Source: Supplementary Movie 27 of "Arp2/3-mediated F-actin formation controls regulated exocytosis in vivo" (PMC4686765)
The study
The authors film regulated secretion in Drosophila larval salivary glands, whose cells hold large secretory granules (3-8 µm) filled with mucin-type cargo released through the apical membrane into a lumen. They use live markers, drugs and RNAi to study the actin cytoskeleton in this process.

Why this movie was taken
It belongs to a set in which genes for actin regulators are knocked down in the gland by in vivo RNAi. Here the target is WASp, an activator of the Arp2/3 complex. Red is Lifeact-Ruby, which reports F-actin; no cargo or membrane marker is shown. Third-instar glands were dissected and imaged live by confocal microscopy during secretion. Single panel, the full imaging frame from which Supplementary Movie 26 was taken; no control gland is included. The printed clock runs from 00:00:00 to 01:47:25 (read as h:min:s; the format is not stated). Scale bar 5 µm according to the caption.

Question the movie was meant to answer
Where and when does F-actin signal appear in a secreting gland with WASp knocked down, and how is it distributed over time?

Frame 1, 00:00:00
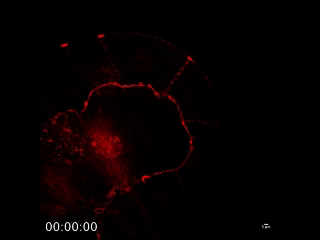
The larval salivary gland is a tube of large, polarised secretory cells surrounding a lumen. Before secretion, they are packed with mucin-filled granules. A granule fuses with the apical membrane and opens a pore, and in normal glands its membrane then acquires an actin coat that works with myosin II to squeeze the viscous cargo out. WASp activates Arp2/3, which nucleates branched actin, so its knockdown asks how much of that coat depends on this route, and whether actin still appears on granules, in what pattern and for how long.

At the start, Lifeact-Ruby marks a nearly continuous apical cortex around a wide, dark lumen, with thinner lateral borders running out to the basal surface and bright foci where cells meet basally. Cortical F-actin therefore persists despite the knockdown, although its completeness is unknown. The wide lumen suggests that some cargo has already been released, but cargo is unlabelled. Small rings and hooks of F-actin sit at the apical surface, especially along the lower stretch and in the neighbouring cell cut obliquely; they are probably fused granules with some actin recruited. The hazy, faintly striated patch is probably cell surface grazed by the focal plane. One frame cannot show whether these structures are forming, stalled or shrinking.

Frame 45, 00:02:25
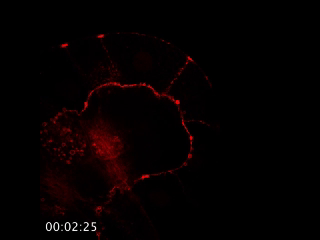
Individual granules are still recruiting F-actin in the WASp-depleted gland, and at least some of these coats contract. On the apical membrane opposite the hazy patch, a faint Lifeact-Ruby ring appears within about 25 seconds, brightens over the next minute, then tightens to a compact, nearly filled spot by about two minutes. It stays attached to the cortex throughout, so it is probably a fused granule gaining actin and then shrinking as cargo leaves. Drift through focus could mimic this, but neighbouring cortex holds steady.

Other coats emerge asynchronously further along the same surface, as expected if each granule assembles actin after its own fusion. The bright hook flattens toward the cortex, perhaps as its membrane collapses, while the obliquely cut cell gains more discrete rings.

WASp knockdown therefore has not abolished coat assembly: depletion may be incomplete, or other nucleators may contribute. Without a control, normal speed and efficiency cannot be judged, nor can cargo release be confirmed.

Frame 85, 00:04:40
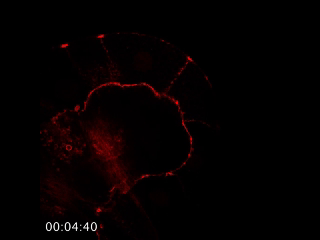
Granules coated earlier are now finishing their cycle while new ones start, so the WASp-depleted gland is turning F-actin over granule by granule. The compact spots along the far apical membrane dwindle into the cortical line, and the ring beside the lower neighbouring cell condenses to a dot by about 03:30. Coat actin is probably disassembling as the emptied granule membrane merges with the apical surface.

New coats repeat the sequence. Beside the notch in the apical membrane, a faint ring appears at about 03:05, brightens by 04:00 and is small and nearly filled by 04:40, so build-up and shrinkage take roughly 90 seconds. In the obliquely cut cell, another ring emerges by 04:00, then brightens and tightens slightly, while many surrounding puncta fade.

The steady lateral borders argue against large focal drift, though small granules could still leave the plane. Contraction and clearance therefore both still occur in at least some granules; whether their cargo was expelled remains unseen.

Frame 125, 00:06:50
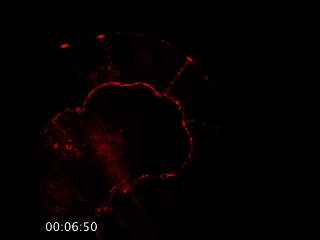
Actin coats in the WASp-depleted gland now divide into ones that clear and ones that linger, so assembling F-actin does not commit a granule to rapid collapse. In the obliquely cut cell, the ring that appeared by 04:00 is still open at 06:50, only slightly tighter and thicker. Its neighbour, barely visible at 04:40, brightens by about 05:45 and then holds as a small ring. These granules may be contracting slowly or stalling, perhaps because their actin is poorly organised for myosin II to pull on, but without a control this could be normal variation.

The coat beside the notch stays compact until about 06:25 before merging into the cortex, so the 90 seconds noted earlier covers build-up and tightening, while clearance takes about two minutes more. The dot in the lower neighbouring cell dims over the same period.

New recruitment continues: along the lower apical membrane a faint loop emerges around 06:10 and sharpens by 06:50, still joined to the cortex, as expected for a freshly fused granule.

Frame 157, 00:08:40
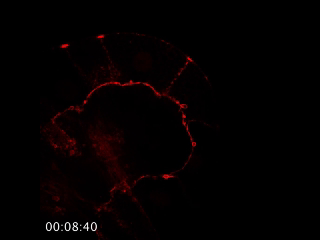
The WASp-depleted gland has entered a busier phase of granule coating, with several cells recruiting F-actin within about 90 seconds. Along the far apical membrane, a ring beside a lateral border is faint at 07:05, bright by 07:45 and nearly filled by 08:25. One on the upper apical dome tightens to a nub over a similar time. Another further along appears at about 07:45 and is still a small open ring at 08:40, while a loop near the notch is only now closing. All bulge into the cytoplasm while touching the cortex, as fused granules should. Their staggered starts suggest independent fusions rather than one shared trigger.

The lower loop that emerged around 06:10 has condensed into a bright spot, taking about two and a half minutes, so contraction time varies between granules. The two lingering rings in the obliquely cut cell also shrink and fade among the puncta, which favours slow contraction over the stalling I raised earlier, although granules there could slip out of focus.

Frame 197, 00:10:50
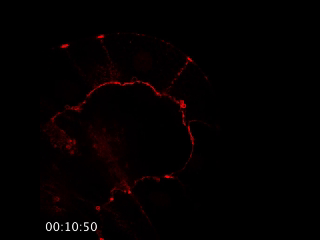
The WASp-depleted gland keeps up its staggered coating. On the far apical membrane, the ring still open at 08:40 is nearly filled by 09:20 and largely merged into the cortex by 10:50, so its actin contracts faster than it clears. In the lower neighbouring cell, one granule gains a ring by 09:05 and is a compact bright spot by 10:10. A second coat appears deeper along that surface by about 09:45, and is still a small open ring at 10:50.

The larger, elongated ring higher on the far membrane rounds up and shrinks slowly, and by 10:25 a second coat abuts it. That granule may have fused with the cortex independently or with the already fused granule (compound fusion); without a membrane marker these cannot be separated. Faint rings on the upper dome and near the left fold at 10:50 are probably newly coating granules.

Meanwhile the grazed, hazy cell surface has lost nearly three-quarters of its signal since the start, and the obliquely cut cell has shrunk, although the dome cortex and lateral borders keep theirs. That side of the gland is therefore leaving this plane, perhaps as the lumen widens there or the tissue rolls, so fading granules there need not have cleared. A ring in the grazed cell beyond the lower neighbour barely changes, but its link to the apical surface is unclear.

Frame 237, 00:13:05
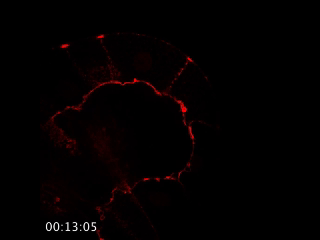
Granule coating in the WASp-depleted gland is now clustering at one stretch of the far apical membrane. Beside the two abutting coats, a third F-actin ring appears by 11:20, brightens by 11:30 and is a compact spot by 13:05, while the older pair condenses into a bright cortical strip. Three granules coating in succession could reflect a locally favoured fusion site or granule-to-granule fusion, which Lifeact alone cannot separate.

The faint upper-dome ring proves to be a true coat: it brightens by 11:20, is nearly filled by 12:25 and is now a nub on the cortex. In the lower neighbouring cell, the deeper ring tightens and dims as another assembles beside it from about 12:00, so recruitment continues there too.

Near a junction on the lower far side, a ring seen by 12:00 tightens only by 13:05, when a fainter one abuts it. Beside it, the apical corner of the far cell rounds up and gains F-actin on one side only: an arc about twice as wide as a granule ring is faint at 11:30, bright by 12:40 and starting to shorten by 13:05. It may be an incomplete coat on a large fused granule, or junctional actomyosin pulling the corner in; nothing here marks the membrane.

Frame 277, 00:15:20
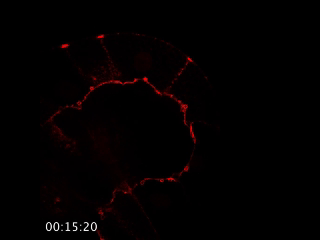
The WASp-depleted gland now starts another burst of coating, with at least four granules gaining F-actin between about 13:45 and 14:40 in separate stretches of apical membrane. On the upper dome, beside the earlier nub, a ring appears by 14:10, brightens by 14:40 and is a compact spot by 15:20, so coating and tightening together take little over a minute. Two more rings further along the dome are clear by 14:40, yet remain small and open at 15:20. The faint ring near the lower far junction opens out by 13:45, brightens, then tightens to a nearly filled spot.

At the clustered site, the compact spot persists until 14:10, then gives way to a new open ring beside it by 14:40. A fresh granule has probably fused there, either with the cortex or with the remnant, which strengthens the idea of a locally favoured site, although re-expansion of the contracted granule cannot be excluded.

Small rings also emerge along the lower apical membrane, so recruitment shows no sign of running down.

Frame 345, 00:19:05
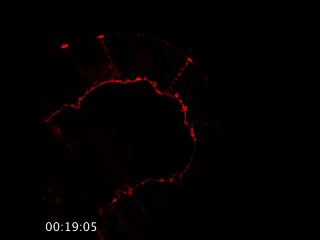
Granules in the WASp-depleted gland continue to coat and contract in relays, and some take far longer than others. At the lower end of the bright strip on the far apical membrane, an open F-actin ring appears by 16:00, brightens by 16:40 and is a compact spot by 17:45. On the upper dome, a new coat beside the earlier compact spot fills by 17:20 and then flattens into the cortex. The ring at the clustered site, by contrast, stays open from about 14:40 to 17:45 and only then shrinks. Both timings occur on the same apical surface, so the difference probably lies in individual granules, perhaps in coat organisation, pore width or cargo load.

A fresh ring appears near the upper far lateral border by 18:25, at first slightly apart from the cortical line, then brighter and tighter by 19:05. It probably connects to the lumen outside this plane or through an already fused granule. The thin-cortex stretch below the strip gains no obvious new coat, so actin recruitment remains uneven along the apical surface.

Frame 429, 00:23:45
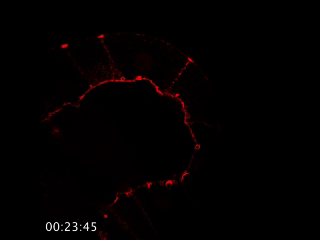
The WASp-depleted gland now shifts much of its granule coating to the lower and far apical membrane, including the thin-cortex stretch that was quiet until now. There, a complete F-actin ring is absent at 22:10, clear by 23:05, and smaller and brighter by 23:45. A thin local cortex therefore does not prevent coat recruitment or tightening, so the earlier quiet probably reflected a lack of fusions rather than an inability to build coats.

Several larger coats in the lower cells are visibly one-sided. A hook present by 20:00 brightens, then folds into a compact nub by 23:05; an arc near the lower far junction, clear by 22:10, is still hook-shaped at 23:45. Between them, a partial coat closes into a thick, uneven ring. Patchy actin assembly after WASp loss could explain this, but so could an oblique cut or normal coat build-up. The first hook shows that a coat looking incomplete in this plane can still condense. Faster cycles continue near the notch and in the lower neighbouring cell.

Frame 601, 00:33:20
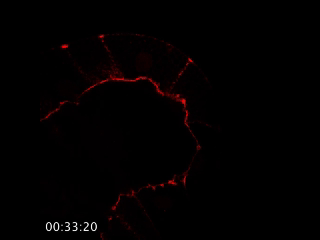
The WASp-depleted gland still completes coat cycles at about the earlier pace, but some F-actin deposits are not clearing. On the thin-cortex stretch, the ring from 23:45 is a dot by 25:20 and dim by 26:50. A small faint ring appears at the same place at 28:25 and fades, and another is present at 33:20, suggesting repeated fusion at one site, though renewed actin assembly on a remnant is possible. At the upper far bend, a ring open at 31:45 is a compact spot by 33:20.

The lower far cells behave differently. The thick, uneven ring condenses by 26:50 into an irregular patch that shrinks only slowly, while the one-sided hook near the junction straightens by about 26:00 into a basally directed streak that persists to the end of this stretch. Perhaps membrane there collapsed without being fully retrieved or smoothed, or the streak is junctional actin.

The upper dome's broad bright nub flattens into the cortex, probably as contracted granules are absorbed. Small spots still come and go beside it, two of them near the lateral border around 30:30, so coating there has thinned at most rather than stopped.

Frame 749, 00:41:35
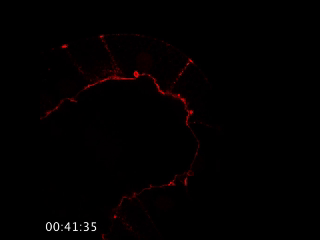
Granules in the WASp-depleted gland keep coating and contracting, and one on the upper dome shows the apical cortex opening first. Cortical F-actin there fades from about 38:30, leaving a gap by 39:35. An arm of F-actin then extends from the gap's edge at 40:00, closes round a granule as a thin ring by about 40:30, and tightens to a bright, filled spot by 41:35. In normal glands, cortical actin clears before a granule fuses and coats it afterwards (PMC10038153), so that order survives the knockdown here. An earlier dome ring at 34:00 and a nub at 35:35 have flattened by 37:50.

Granules also coat in succession on the upper far membrane: one ring appears by 37:10 and is filled by 38:40, and a second coat abuts it by about 39:35. This again suggests a favoured fusion site or compound fusion.

On the thin-cortex stretch, the ring from 33:20 tightens and has nearly cleared by 37:00. Two later coats form further along, each going from open ring to compact spot in about a minute, showing that activity there is not just one remnant regaining actin. The lower patch and basally directed streak persist, so clearance remains uneven.

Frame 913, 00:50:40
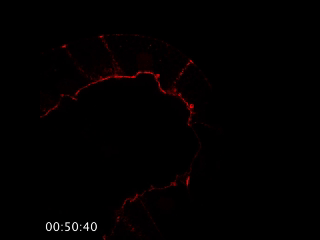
Granules in the WASp-depleted gland still assemble complete coats and contract them quickly more than 50 minutes into the recording. On the upper far membrane, a thin, closed F-actin ring absent at 47:35 is wide open at 49:05, then clearly smaller, thicker and brighter by 50:40. Actin therefore can surround a granule, at least in this plane, before most of its shrinkage, as expected if the coat then squeezes cargo out.

On the upper dome, the bright ring from 41:35 collapses by 43:05 and merges into the cortex by 46:15. A second ring further along, open at 44:40, is compact by 46:15, with a fainter neighbour beside it; both flatten by 49:05 before another nub appears there. The cortex then looks smoother, so contracted granules are probably being integrated.

Thin-cortex coats form and clear within about three minutes, whereas the basally directed streak persists. This favours a stable junctional or folded-membrane structure over an active granule.

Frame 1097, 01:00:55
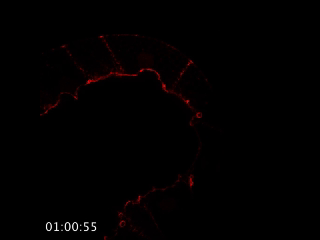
Granules in the WASp-depleted gland are still coating an hour in, along most of the apical membrane, and one small stretch of the upper far membrane keeps repeating. The coat compact at 50:40 clears by 52:25. Two coats sit side by side at 54:00; one is nearly merged by 55:50 while the other is a smaller ring. A further ring at 57:35 condenses to a spot by 59:10. Beside it another ring emerges from 59:50, gains most F-actin on its lumenal side first, and is a bright, closed ring at 01:00:55. A remnant would have to re-expand to explain that, so repeated fusion there is more likely.

The dome's left flank is busy too: a ring at 51:35 is compact by 52:30, and more spots follow over the next six minutes. Small rings form on the lower far membrane between 52:40 and 54:40 and have mostly cleared by 57:00, while in the lower neighbouring cell one ring shrinks as a larger one appears beside it. The thin-cortex stretch shows no clear coat, though brief ones may be missed.

The apical membrane curves more deeply near the upper far junction and the left fold, perhaps from added granule membrane. The persistent streak becomes thicker and lobed, so it may be less inert than I suggested, perhaps abutted by a new coat.

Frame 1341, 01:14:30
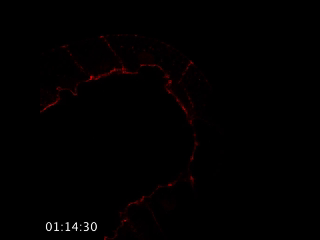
Granules in the WASp-depleted gland are still coating and contracting, but the earlier hot spot on the upper far membrane goes quiet while other cells become active. There, the open F-actin ring is gone by 01:03:10, and a spot and small ring present at 01:05:20 have merged into the cortex by 01:07:35, with no clear successor. On the dome flank, a bright ring at 01:03:10 collapses within about two minutes, and a thin, wide one at 01:12:15 gives way to compact spots. Near the left fold, a thin ring at 01:10:00 has condensed by 01:12:15, so complete coats still form and tighten.

The far apical membrane straightens and its thin stretch becomes beaded with F-actin, perhaps as contracted granules are integrated. However, a new punctate border appears behind it, so tissue movement or a changed optical section probably contributes. The persistent streak loses its lobes and shrinks, which favours slow clearance over the stable junctional structure I suggested, with the same caveat.

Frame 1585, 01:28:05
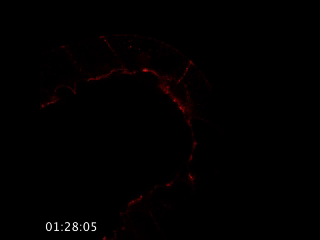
Granule coating in the WASp-depleted gland is now sparse, while the apical cortex and the cells behind it reorganise. Two granules still coat and tighten: a small ring beside the upper dome at 01:16:00 is compact by 01:16:40 and flattens into the cortex by 01:18:55, and in the lower neighbouring cell a ring closed at 01:16:30 is compact 40 seconds later. The second coat then lingers as a dimming spot for several minutes. Few distinct rings follow, so fusion is probably slowing, though coats lasting under two minutes could be missed.

On the dome, actin instead builds within the cortical line from 01:23:35, peaks as a flat bright patch around 01:25:50 and then dims slightly. It may be a collapsed granule or local cortical contraction, since the adjoining step in the membrane levels out. The upper far cortex broadens into a diffuse, punctate band, perhaps from unsmoothed granule membrane, although a tilting apical surface would look similar.

Behind the dome cortex, dark spaces without an F-actin ring open beside the nucleus by about 01:19 and widen. They may be swollen or merged granules; a separate WASp-knockdown gland with labelled cargo holds large merged compartments beside its nuclei. The basally directed streak keeps its remaining signal, so its clearance has stalled.

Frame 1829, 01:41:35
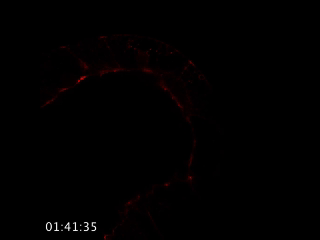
The WASp-depleted gland is now mainly reshaping its cells, with few recognisable granule cycles. At the left fold, the broad arched pocket persists until about 01:34:45, flattens by 01:37:10 and is replaced by a nearly straight cortex by 01:39:25. The pocket was much wider than the usual granule coats, so this is probably an apical fold opening out, through cortical tension or tissue movement, rather than one granule collapsing. Beside it, a small F-actin hook at 01:34:45 becomes a bright spot by 01:37:10 and then a beaded cortical strip, possibly a late granule coat. The adjoining lateral border thickens into a diffuse wedge, so a tilting cell face may contribute.

The upper far band thins and loses about half its signal, as expected if cortex is smoothing, although bleaching or refocusing could also explain it. In the dome cell, the dark spaces beside and basal to the nucleus have enlarged, with F-actin puncta along their edges but no continuous coat. If they are merged granules, they are not being squeezed empty; vacuoles of a failing explant would look the same. In the next cell, a small ring appears near the basal surface between 01:39:25 and 01:41:10; this far from the lumen, it is unlikely to be an ordinary apically fused granule. The streak is now a compact junctional spot, so its nature remains unresolved.

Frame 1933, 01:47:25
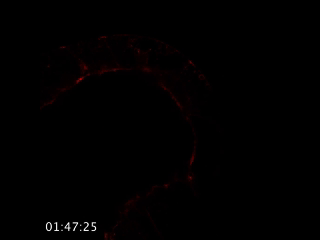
The WASp-depleted gland ends the recording nearly quiescent: no clear granule ring forms and tightens on the apical membrane over these last six minutes. Fusion has probably become rare, through granule depletion or declining health of the explant, although short cycles could be missed.

The apical cortex persists but changes slowly. The beaded strip near the left fold loses brightness, and the membrane beyond it becomes slightly wavy. The bright spot at the lower far junction stays put, while the cortex just above it gains about half as much signal again, against the general trend, so actin is still accumulating locally. Elsewhere, general dimming fits less F-actin, but bleaching cannot be excluded.

The small basal ring keeps its size throughout, unlike most apical coats, which supports my view that it is not an ordinary fused granule. The dark spaces beside the dome nucleus also remain, still without an F-actin coat.

Overall, F-actin still coated and contracted around many granules despite the knockdown, but neither knockdown strength nor cargo release is shown here, so WASp's contribution remains unmeasured.

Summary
Salivary gland cells store mucin in large granules that fuse with the apical membrane. In normal glands, an actomyosin coat then helps squeeze out the cargo. In this WASp-knockdown gland, Lifeact-Ruby marked a persistent apical cortex, thinner lateral borders and repeated rings that were probably coats on fused granules. Several brightened and tightened to compact spots in about one to three minutes, then faded into the cortex; others stayed open longer. Starts were staggered, with bursts around 07:00–08:40 and 13:45–14:40. At 38:30–41:35 one dome site lost its cortical F-actin before a ring formed and filled. Other coats were one-sided, as in the hook at 19:45–23:05 and the arc near the lower junction from 21:35, which left a lasting streak. Over the first 20 minutes the grazed cell surfaces left the plane. Complete coats still formed after 70 minutes. From about 01:16:40 cycles became sparse, dark spaces opened beside a dome nucleus, and a wide apical fold opened out by 01:39:25. No clear cycle occurred in the last six minutes, through granule depletion, explant decline, or both; dimming may include bleaching.

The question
The movie answers where and when F-actin appears fairly clearly, but only partly what WASp does. F-actin lies along the apical cortex throughout and, more weakly, on lateral and basal borders. It also appears as transient rings joined to the apical surface, as at 08:40, 23:45 and 01:00:55, which shrink to spots and clear unevenly. Rings become rare after about 01:16:40. Coat assembly and contraction were not abolished here, in line with residual coat contraction after partial Arp2/3 loss (PMC10501449). What stands out is irregularity: complete rings beside one-sided coats and deposits that do not clear. In one event in the study's separate control movie, a coat encircled its granule within about half a minute and shrank to a clump in about two, so the best cycles here look close to normal. Without a matched control, a knockdown measurement, or cargo and membrane markers, neither how many coats are abnormal, nor uncoated fusions, nor cargo expulsion can be judged.

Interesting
1. The upper-dome cells become about a quarter shorter: their apical surface moves toward a nearly fixed basal surface between 00:00:00 and 01:00:55. Granule contents may be passing into an expanding lumen. The shift is clear, its cause only moderately likely, since tissue rotation could contribute. Volumetric imaging with cargo and membrane markers would test this.

2. Granules coat repeatedly at small apical sites, notably on the far membrane at 11:20–14:40 and 52:25–01:00:55. These may be favoured fusion sites or compound fusions. I am fairly sure of the clustering, not the mechanism. Mapping fusions with a membrane marker and lumenal dye, against randomised positions, would separate them.

3. A one-sided arc near the lower far junction straightens by about 26:00 into an F-actin streak that persists, thickens, halves by about 01:15 and ends as a compact spot. It could be granule membrane left crumpled rather than integrated, or junctional actin. Its persistence is clear, its identity uncertain. Junction, membrane and myosin II markers, compared with control and stronger WASp or Arp2/3 depletion, would show which.

4. Dark spaces grow beside a dome nucleus from about 01:19, without an F-actin ring. They may be merged granules that cannot be squeezed empty, as a cargo-labelled WASp-knockdown gland suggests, or vacuoles of a declining explant. Cargo and membrane labels in the same gland would decide.

